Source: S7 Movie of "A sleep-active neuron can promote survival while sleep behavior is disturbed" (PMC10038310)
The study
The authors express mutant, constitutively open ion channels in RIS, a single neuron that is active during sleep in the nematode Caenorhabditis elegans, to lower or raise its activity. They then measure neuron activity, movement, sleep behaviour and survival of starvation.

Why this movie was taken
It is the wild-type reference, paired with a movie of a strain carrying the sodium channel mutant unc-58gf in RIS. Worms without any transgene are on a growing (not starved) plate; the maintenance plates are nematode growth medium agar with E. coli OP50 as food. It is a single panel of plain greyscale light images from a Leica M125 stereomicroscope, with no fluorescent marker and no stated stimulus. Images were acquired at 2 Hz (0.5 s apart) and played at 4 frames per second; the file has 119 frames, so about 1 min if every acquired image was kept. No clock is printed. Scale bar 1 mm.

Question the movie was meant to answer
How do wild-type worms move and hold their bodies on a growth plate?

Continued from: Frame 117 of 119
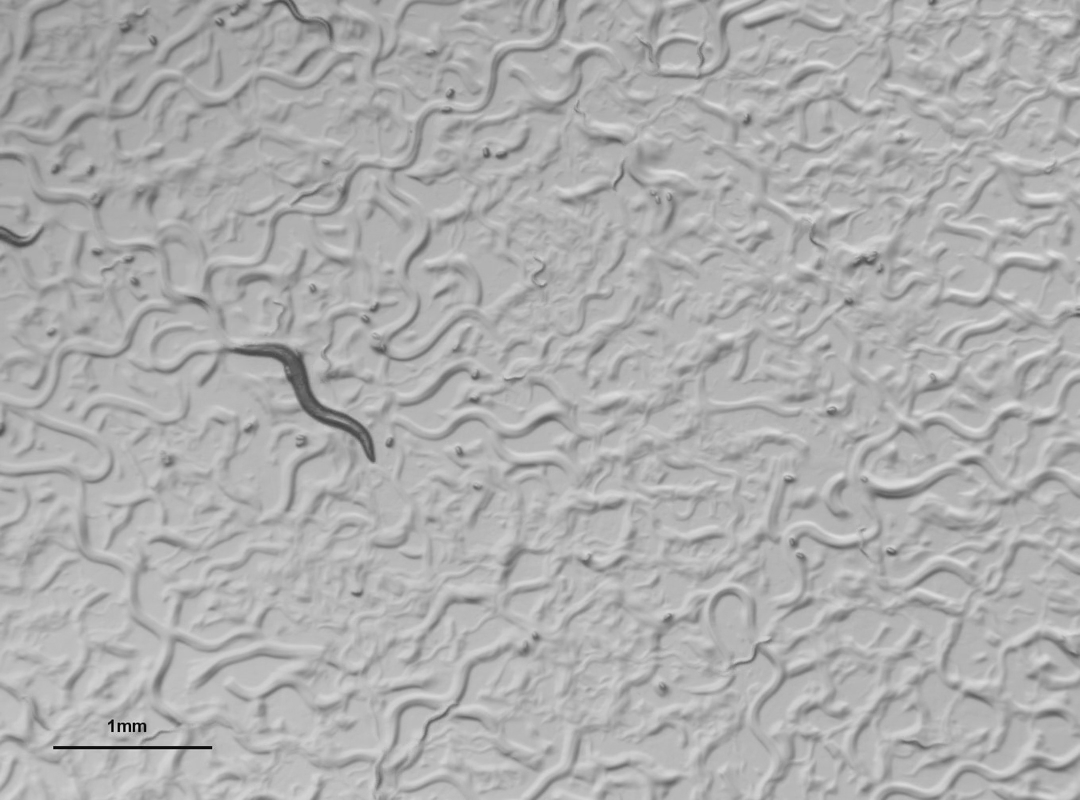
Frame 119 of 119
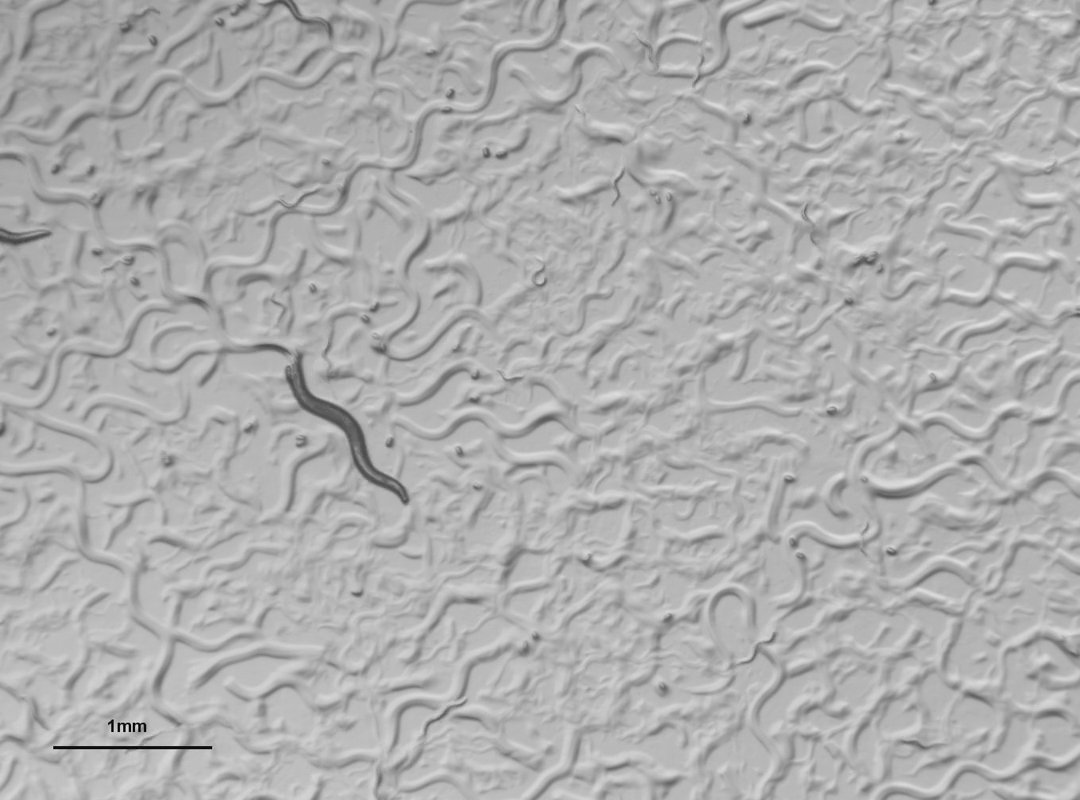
The second adult's motor circuit is still in its forward run as the movie ends. Over 1 s its head bends to one side and then swings back to the other, the half cycle expected at 0.5 Hz, and advances about 0.3 mm, slightly faster than before. The rear slides along the path set by the front, while the probable eggs in the groove stay put and emerge beside the tail.

The third worm straightens its hooked tip and reaches in by less than 0.1 mm. This supports probing and does not yet show a committed run.

Larval activity remains individual: several small larvae extend or uncurl by about 0.1 mm, the tiny central one tightens into a near loop, and the upper one barely shifts. Wild-type animals thus end as they began, awake and actively bent, with no shared halt. A minute on food offers no clear sleep bout, so this is a reference for waking movement and posture; how RIS contributes cannot be judged here.

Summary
Well-fed wild-type adults crawl by alternating dorsal and ventral body-wall muscle contraction. Bends appear at the head and are relayed tailward, pushing the body along its own groove. From other work, cholinergic and GABAergic motor neurons pattern this, and RIS can halt it. Times assume 0.5 s per frame.

At the start, two adults complete deep turns, and by 5 s the central one is running forward at about 0.3 mm/s. It slows for 2–3 s near the edge, then exits by 17 s. The edge adult, probably showing its tail, backs up for about 2.5 s, then moves forward with a brief pause and leaves (2–10 s). From about 17 to 35 s mainly larvae remain in view, apart from a slim adult-sized worm crossing a corner (22–31 s). Larvae crawl slowly, hold bent postures for seconds, then resume, and one appears to reverse and turn. From about 35 s another slim adult-sized worm runs at 0.2–0.25 mm/s with a 0.4 Hz rhythm, brushing two larvae and an egg without stopping. A larger adult runs at 0.5 Hz until the end (59 s), while larvae still mix pauses and movement.

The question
The movie answers this clearly for waking adults and partly for larvae. Adults crawl mainly forward at about 0.2–0.3 mm/s, with smooth, actively held S-shaped waves, occasional deep turns and brief individual pauses (frames 1–24 and 84–119). Larvae move more slowly and dwell more, often holding hooks or U-bends before crawling again (frames 39–84). No animal that could be followed lies limp, and there is no shared halt. Bent posture alone is a weak marker: worms in the paired RIS unc-58gf movie also look bent but mostly stay in place, so net displacement is the more useful reference. One minute cannot measure sleep, some still larvae stay unresolved, and few adults are sampled. RIS activity is not visible.

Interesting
1. Contact rarely stops a crawling adult. The slim worm's nose meets a larva (frame 87), its head region meets another (frames 94–95) and its head sweeps over an egg (frames 99–100); the larger adult crosses eggs (frames 111–113). Neither reverses or clearly slows. I am sure of the behaviour, not the cause: contact may be too weak, or forward drive may suppress withdrawal. Present eggs, beads or larvae to slow and fast worms while imaging ASH and AVA.

2. Larvae respond more to such meetings. The central larva nearly stalls for about 2 s against a smaller one (frames 4–8) before sliding past, and the larva met at frames 94–95 turns along the larger body and leaves on a new course. Two cases cannot show cause. Compare staged meetings in touch mutants, and in larvae lacking RIS.

3. The edge adult's sequence (probable reversal, resumed forward movement with a bent front, brief pause) resembles a reorientation. In other work, animals without RIS make fewer long reversals and stops (PMC6736843). Part of the animal is out of view, so this is a moderate guess. RIS calcium imaging in freely moving worms on food would test whether such pauses involve RIS.

